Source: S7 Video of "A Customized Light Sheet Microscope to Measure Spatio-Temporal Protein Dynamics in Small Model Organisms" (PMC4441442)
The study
The authors build a light sheet microscope and use it to image fluorescently tagged proteins in 3D in whole, live adult C. elegans, including after photobleaching part of the animal (FRAP).

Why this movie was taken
It is part of the FRAP test. The transgenic worm expresses DCAP-1::dsRED (red) from its own promoter; DCAP-1 is a decapping activator used as a marker of P bodies, small cytoplasmic granules. The strain also carries IFE-2::GFP, not displayed here. The anterior part was bleached with a 532 nm laser, aiming for 10-20% of its initial signal, then imaged as light sheet stacks (7 µm steps). The worm was immobilised with nanoparticles on agarose, without anaesthetic. The movie is a single-panel 3D rendering: the turning is the rendering, not worm movement, and each full 360° turn is followed by a new time point. Imaging was typically every 30 min for 3 h; the exact times shown, and whether a pre-bleach view is included, are not stated. No clock, scale bar or anterior label is visible in the first and last frames.

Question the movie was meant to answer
Does DCAP-1::dsRED signal in the bleached region change over time, and if so, where and in what form?

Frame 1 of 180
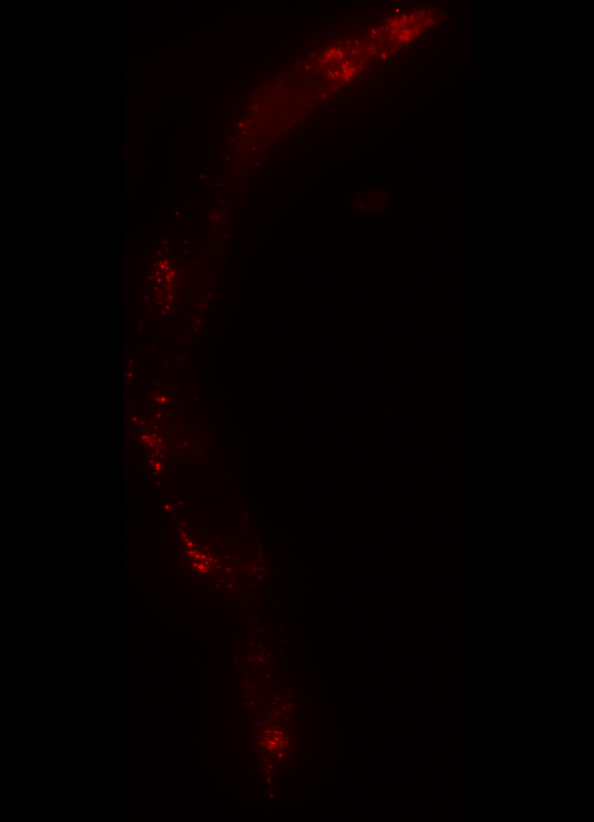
DCAP-1 helps activate removal of the mRNA 5′ cap, committing transcripts to decay, and it concentrates with other decay and repression factors in P bodies. These membraneless granules exchange components with the surrounding cytoplasm; in human cells DCP1, the DCAP-1 counterpart, exchanges rapidly (PMC7200159). In this living adult *C. elegans*, DCAP-1::dsRED under its own promoter reports both the granules and the dispersed protein. Bleaching destroys fluorescence without necessarily removing DCAP-1, so signal returning to the anterior would have to come from newly made and matured dsRED or from unbleached protein within the same cells. Cell boundaries should limit resupply from the rest of the body.

At this point DCAP-1 is in both forms. Discrete puncta lie along the whole body, grouped in several midbody clusters and near the narrow, tapering end, which is probably the tail. The opposite end, probably the head, holds dense granules in two groups, perhaps at the two pharyngeal bulbs, followed by a smoother haze that could be cytosolic DCAP-1 or gut autofluorescence. The head is among the brightest regions, but that does not place this frame before bleaching: in the authors' two-colour movie of another worm, the head is also the DCAP-1-richest region. Their IFE-2::GFP movie of what looks like this same worm starts with the tissue behind the head already dim, so this is probably an early view after the bleach. The faint, egg-sized oval beside the worm may be a laid embryo.

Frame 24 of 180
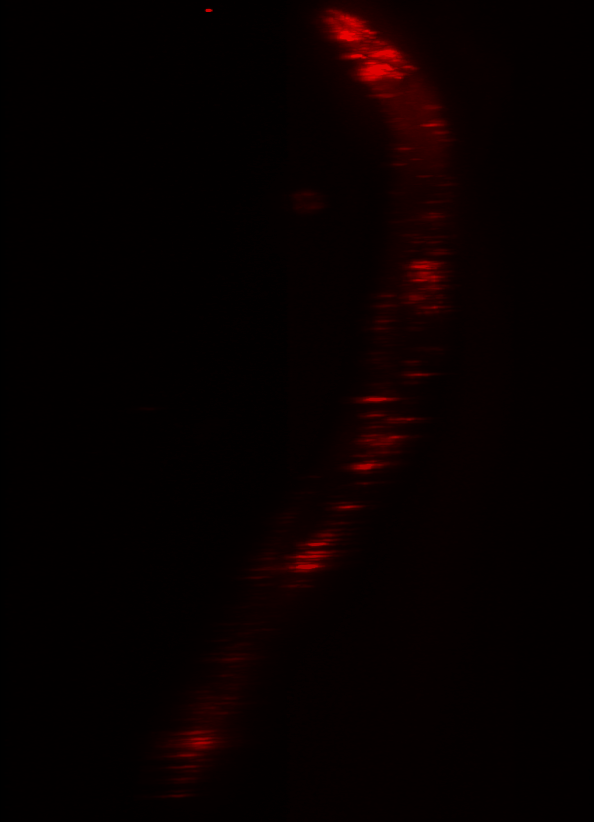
DCAP-1 shows no change in amount or form that can be credited to the worm here. This still appears to be a single time point, with the same granule clusters keeping their order and spacing along the body as the rendering turns past the reverse side. The presumed head looks brighter than at the start, but that comes with the change of view and is not evidence of recovery. Likewise, the P bodies have not become filaments: coarse depth sampling stretches them into streaks from the side, and they become compact puncta again near the opposite face.

The turn does add anatomy. The midbody clusters follow mainly one flank, leaving much of the neighbouring interior dim, so the visible granules are concentrated in particular tissues; hypodermis or intestine are possibilities, but no tissue marker settles it. The haze behind the head stays within the body from every angle, consistent with dispersed DCAP-1 or gut autofluorescence. Nothing within this turn shows whether the anterior has lost signal to the bleach, because there is no earlier time point to compare.

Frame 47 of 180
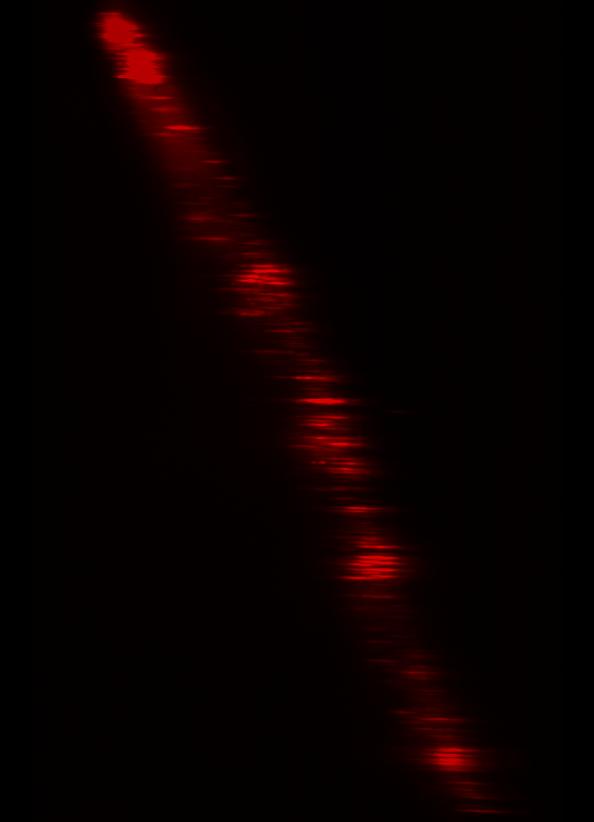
DCAP-1::dsRED now appears brighter in the presumed head, but it brightens along the whole body too, so this is not yet recovery of the bleached region. A new time point has begun: the tail granules have moved rearward by about 1.5% of body length, more than the posterior midbody cluster, while the anterior midbody cluster holds its place, so the worm probably straightened or extended its tail between stacks.

Compared at matching angles, the haze behind the head gains about 1.5-fold. The embryo-like oval beside the worm gains just as much, midbody granules gain as much or more, and a faint speck outside the worm roughly doubles. DCAP-1 synthesis in bleached tissue could not brighten a speck outside the body, so stronger illumination or display scaling is the likelier cause. The fuller, merging head patches follow from the same gain, because the brightest head granules reach the top of the display range.

A small true recovery, through dsRED synthesis or maturation or exchange within cells, could be hidden under this change. Nothing here singles out the anterior, and immobilisation stress need not be invoked.

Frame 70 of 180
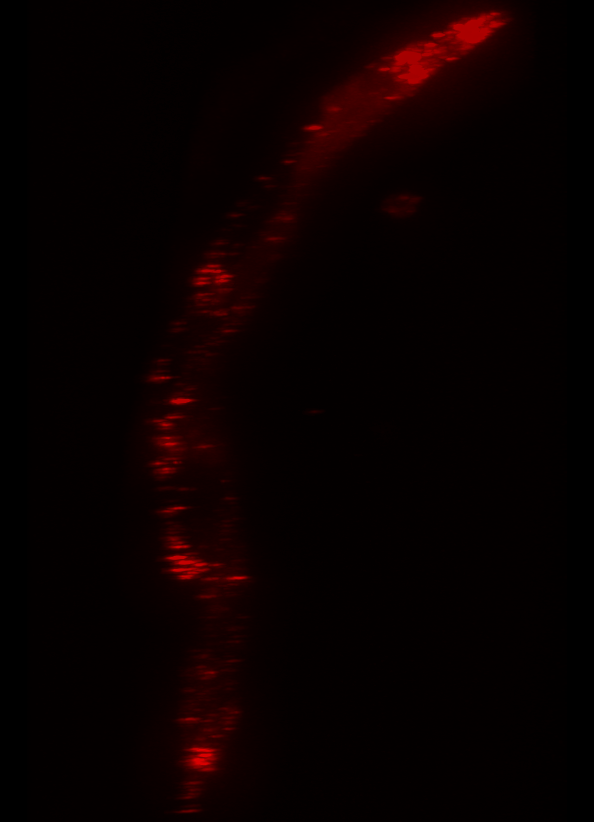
DCAP-1 shows no further change here that can be credited to the worm. Every granule cluster, including the tail group that had shifted earlier, keeps its place along the body axis, so this is probably still the second time point. The head's apparent brightness varies with viewing angle, so it gives no evidence of recovery here either.

The face-on view does refine the form of the signal. Compact P-body-like puncta surround the two bright head patches, so the head remains granular and there is no evidence that P bodies have fused. Behind them, the smooth signal narrows into a dim band along the concave flank, while most midbody puncta lie along the opposite flank with a darker interior between. A continuous tract starting behind the presumed pharynx would suit intestine, as cytosolic DCAP-1 or gut autofluorescence; the dark interior could be gonad or uterus, where this transgene may be weakly expressed or silenced. Both assignments are guesses.

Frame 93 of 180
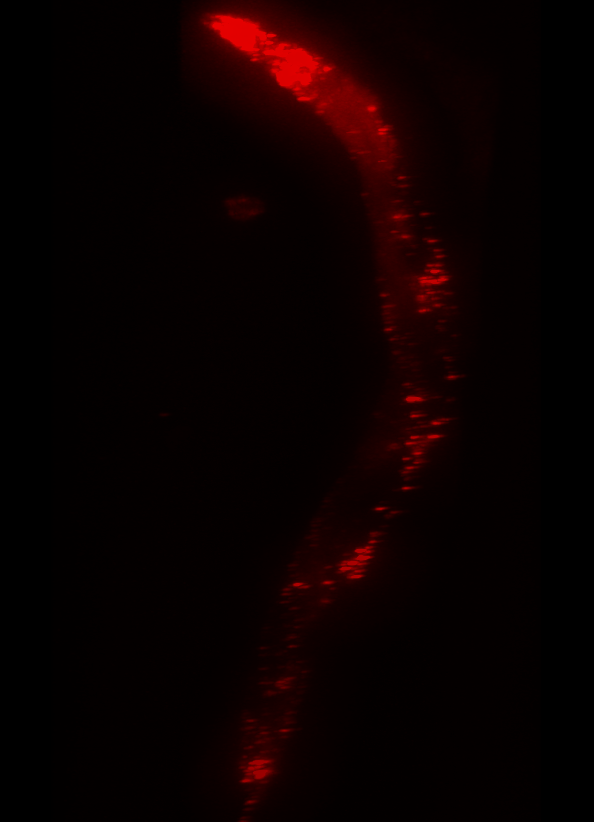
DCAP-1 signal has probably risen in the presumed head and in the haze behind it, and this time the change favours the anterior. A third time point begins soon after the last note: the tail granules move rearward again by a little over 1% of body length, then hold their place, while the midbody clusters barely move. The two head patches now look fuller and nearly merged, and the haze continues as a smooth band along the concave flank into the midbody, where it was faint before.

At matching angles, the head and haze gain roughly 20–30%, while the embryo-like oval is unchanged and the midbody gains less on average, with little change at its centre. A general gain in brightness therefore does not explain this step. The head value is a minimum, because its brightest part is clipped.

If genuine, a smooth increase suggests newly made or maturing DCAP-1::dsRED filling the cytoplasm, with some joining P bodies. Stress alone should mainly shift existing protein into granules. Autofluorescence remains possible for the gut-like band, and saturation hides granule number in the head.

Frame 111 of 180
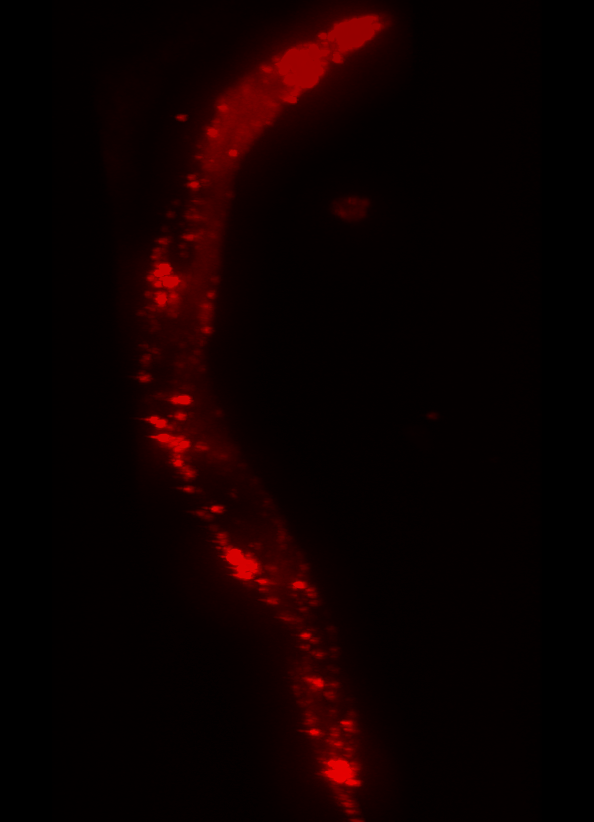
DCAP-1 granules now look larger along the whole body, but this is mostly blur and brighter display and not swelling of P bodies. For most of this interval the P bodies kept their pattern. Then, at the start of a fourth time point, midbody and tail puncta abruptly became rounded blobs, some running together within their clusters, while both head patches became solid. Clusters barely shifted along the body axis.

The blobs are about twice as long as before along the body axis, with less change across it, and the texture of the embryo-like oval outside the worm smears in the same direction. A shared, directional smear points to focus or motion during the stack. The oval also brightens by about 1.6-fold, so more light or a stretched display has pushed granules towards clipping.

In other work P bodies enlarge under stress, as translation falls and untranslated mRNA recruits decay factors, but a change shared by an object outside the body gives no support for that here. The smooth band behind the head persists and gains less than the oval does, so this step adds no evidence of anterior recovery.

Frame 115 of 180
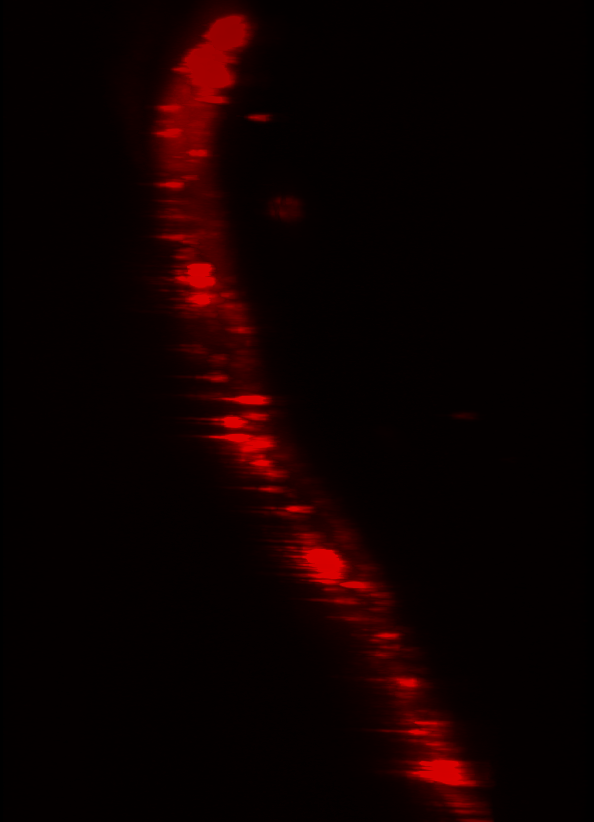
DCAP-1 shows no change over this short interval that can be credited to the worm. Every granule cluster keeps its place along the body axis, so this is still the probable fourth time point. The P bodies stay large but grow no further, as expected if a blurred stack was simply carried through the whole turn. Their sideways streaking is the coarse depth sampling again.

The two midbody populations close up only in projection: the row of puncta swings across toward the smooth band, hiding the dark interior between them. They still look distinct, granular against diffuse, as expected if they lie in different tissues or the band is gut autofluorescence.

One bright punctum near the head crosses from one side of the body to the other and stands clear of it, so it is probably a particle outside the worm, not a P body.

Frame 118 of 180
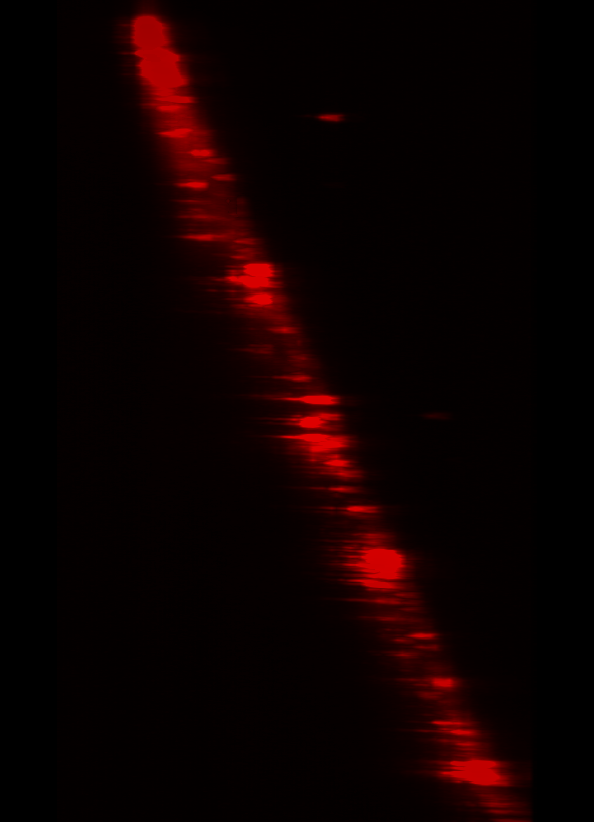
DCAP-1 again shows no change that can be credited to the worm. The P bodies keep their order, spacing and enlarged form along the body axis, and both head patches stay solid, so this is still the probable fourth time point, with neither further recovery nor further swelling.

The turn does help with anatomy. The worm's curve flattens into a nearly straight line in this edge-on view, so its bend lies largely in one plane. *C. elegans* usually lies on its side and bends its body dorsoventrally, so the granular flank and the smooth, concave flank are probably the dorsal and ventral sides, though which is which cannot be told. They overlap here because we are probably looking along that axis, which hides the dark interior without mixing granular and diffuse DCAP-1.

The bright punctum near the head moves further from the body, strengthening the view that it is not a P body in the worm.

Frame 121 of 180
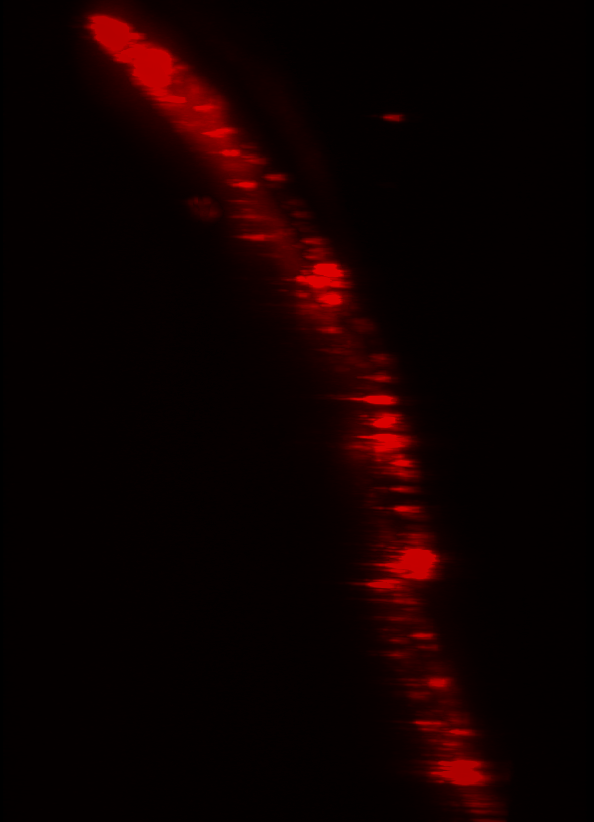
DCAP-1 shows no change over this short interval that can be credited to the worm. The P-body clusters keep their order, spacing and enlarged form, and the head patches stay solid, so this is still the probable fourth time point, with no further recovery visible.

As the body's curve opens again, the granular and smooth flanks separate behind the head, confirming that their overlap was only projection. Several compact puncta also lie over the smooth band, so my granular-versus-diffuse division was too sharp. If they sit in the same cells, the haze is more likely to be cytosolic DCAP-1 that coexists with P bodies, but granules in overlying tissue, or gut autofluorescence, remain possible. Dim rounded bodies along the other flank in the midbody might be germline or embryos in the uterus, a guess without a tissue marker.

The oval beside the worm reappears with a mottled texture, which would suit an embryo with its own weak DCAP-1 or autofluorescence.

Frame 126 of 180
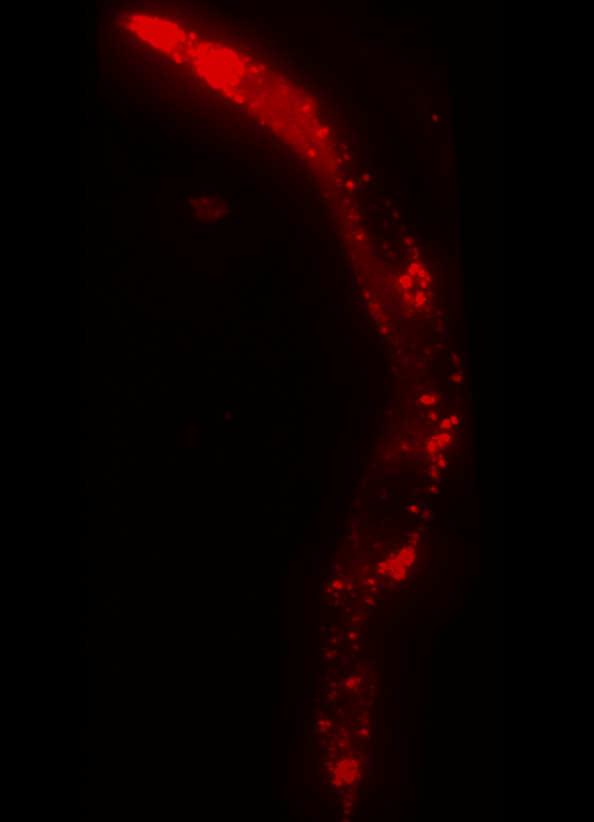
DCAP-1 shows no change here that can be credited to the worm. The P-body clusters hold their axial positions as the view returns to nearly face-on, so this is probably still the fourth time point. The haze behind the head looks brighter only as the angle changes, so it is no evidence of further recovery.

This view better resolves the granules. The anterior midbody cluster is a bunch of separate rounded bodies, so their running together was partly overlap. The whole bunch takes up about 5% of the body length, tens of micrometres in an adult about 1 mm long. That would suit large P bodies crowded within one or a few big cells, such as intestinal cells. It is too large for one coelomocyte, a scavenger cell only 10–15 µm across (PMC10298762).

The dim bodies I suggested might be embryos shrink to puncta far smaller than the oval beside the worm, so they are more likely weak granules. Dark spaces lie both anterior and posterior to the midbody, which would suit the two gonad arms with a silenced transgene, though that remains a guess.

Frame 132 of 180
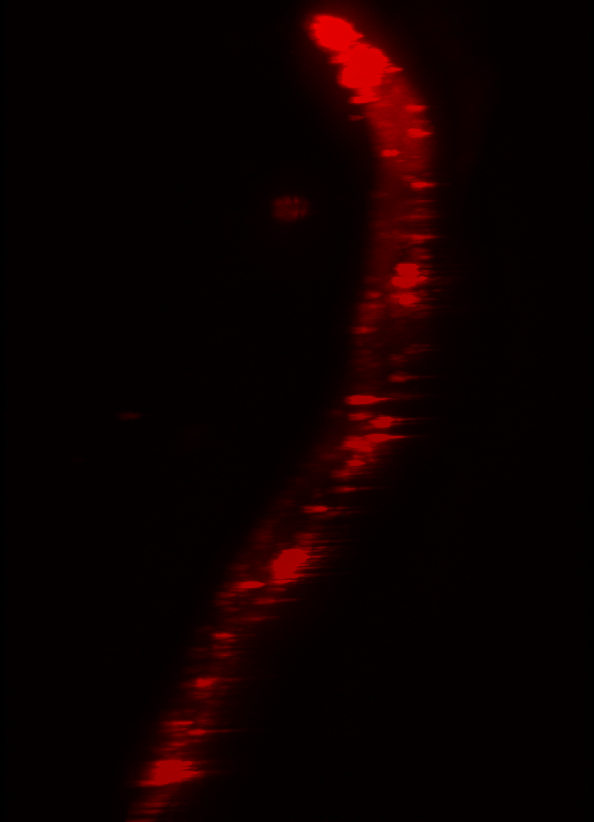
DCAP-1 again shows no change that can be credited to the worm. P bodies keep their order along the body axis, and the head patches and the haze behind them neither spread nor regain visible signal, so this is still the probable fourth time point. The granules lengthen only across the body and all together, as coarse depth sampling predicts.

The turn does test the clusters. The anterior and posterior midbody clusters stay compact from face-on to this steeply oblique view, so their granules are grouped in depth too and are not scattered bodies that happen to overlap. That fits granules crowded within one cell or a few neighbouring cells, though it cannot show whether they are true P bodies or other aggregates of the tagged protein.

The haze still lies inside the body and closes over the dark interior only in projection. The small particle near the head swings in across the body, and a second, fainter particle stands off beside the midbody. Neither keeps to the worm's outline as the view turns, so both probably lie outside it.

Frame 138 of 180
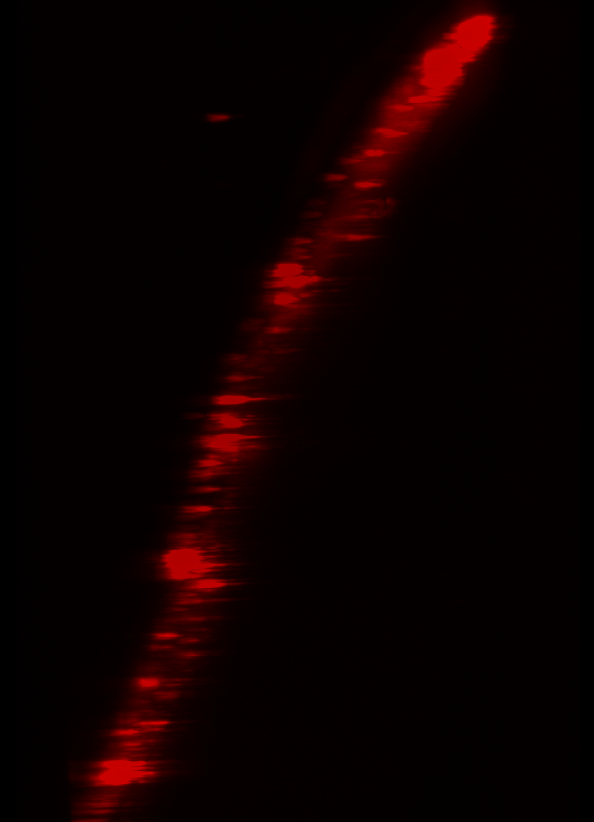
DCAP-1 shows no change here that can be credited to the worm. P-body clusters keep their axial order, spacing and enlarged form, and the head patches stay solid, so this is still probably the fourth time point, with no further recovery visible.

As the body straightens edge-on and then curves the other way, the row of midbody granules and the dimmer diffuse signal swap sides. Such a swap supports two populations lying on opposite flanks, probably dorsal and ventral, and argues against granules scattered evenly through one tissue. Some puncta still overlie the haze behind the head, so P bodies and cytosolic DCAP-1 could share cells there, and gut autofluorescence remains possible.

The mottled oval passes across the body's outline without joining it, which fits a laid embryo beside the worm. The particle near the head has now emerged on the far side of the body and stands clear of it, again outside the worm.

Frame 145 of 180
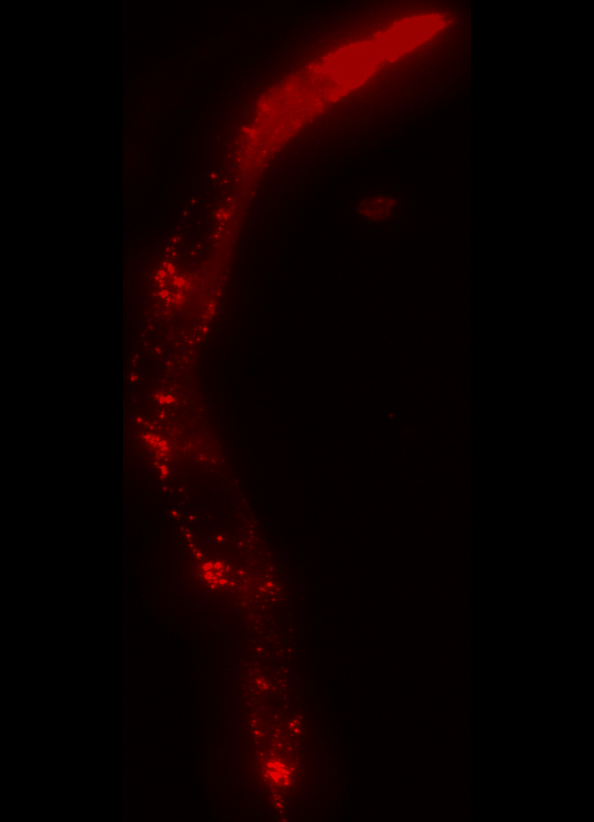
DCAP-1 granules look smaller and sharper along the body, while signal in the presumed head rises modestly. Both changes come in a single step between nearly identical views, and the posterior midbody cluster also shifts slightly while the tail stays put, so this is probably a fifth time point with a small posture change.

Midbody and tail blobs resolve into bunches of fine puncta in the same places, and the embryo-like oval sharpens along with them. P bodies can shrink as mRNAs return to translation, but sharpening shared by an object outside the worm shows that the blur has lifted. The bright particle near the head is also gone, as loose debris would be.

The head behaves differently: its two patches merge into one continuous wedge, where sharper focus alone should separate them. The haze behind it rises about 12–17%, against 6–10% in the oval, while the tail dims slightly. A small local gain in DCAP-1::dsRED is therefore likely, through new synthesis and maturation or redistribution within cells. The wedge exaggerates it, because much of the head was already clipped and a small rise spreads the clipped area.

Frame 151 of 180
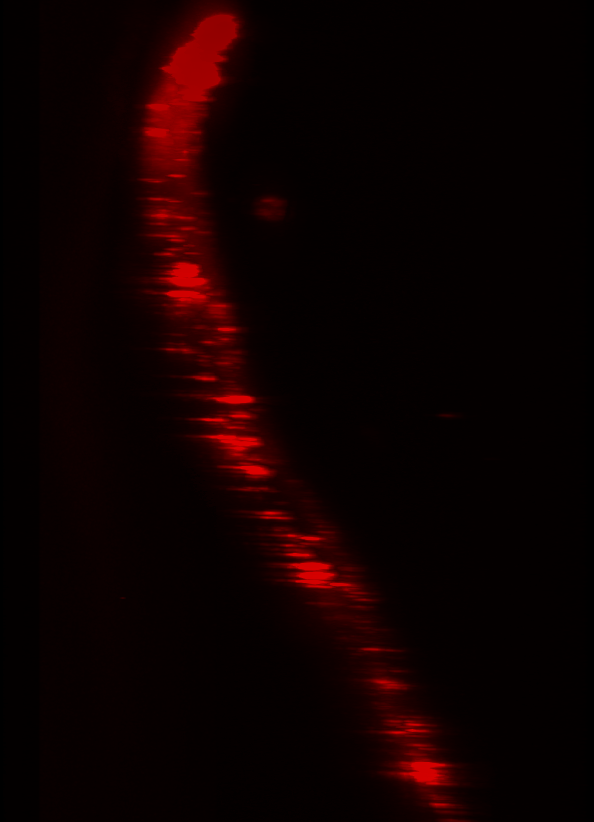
DCAP-1 shows no change here that can be credited to the worm. P-body clusters keep their axial order and spacing as the rendering turns toward edge-on, so this is probably still the fifth time point. The head and the anterior midbody cluster brighten gradually with the viewing angle, so neither adds to the evidence for recovery.

The head signal remains one continuous mass within the body's outline from this side too, so the merging of its two patches was not just overlap in the face-on view. Its rear edge holds its axial position, giving no sign of DCAP-1 spreading toward the tail. Because the mass is probably clipped, it could still hide crowded P bodies within cytosolic protein.

Behind it, the haze spans most of the body's depth and contains a few brighter granules, which would suit a bulky tissue such as intestine holding both forms of DCAP-1. Gut autofluorescence could still supply the smooth part.

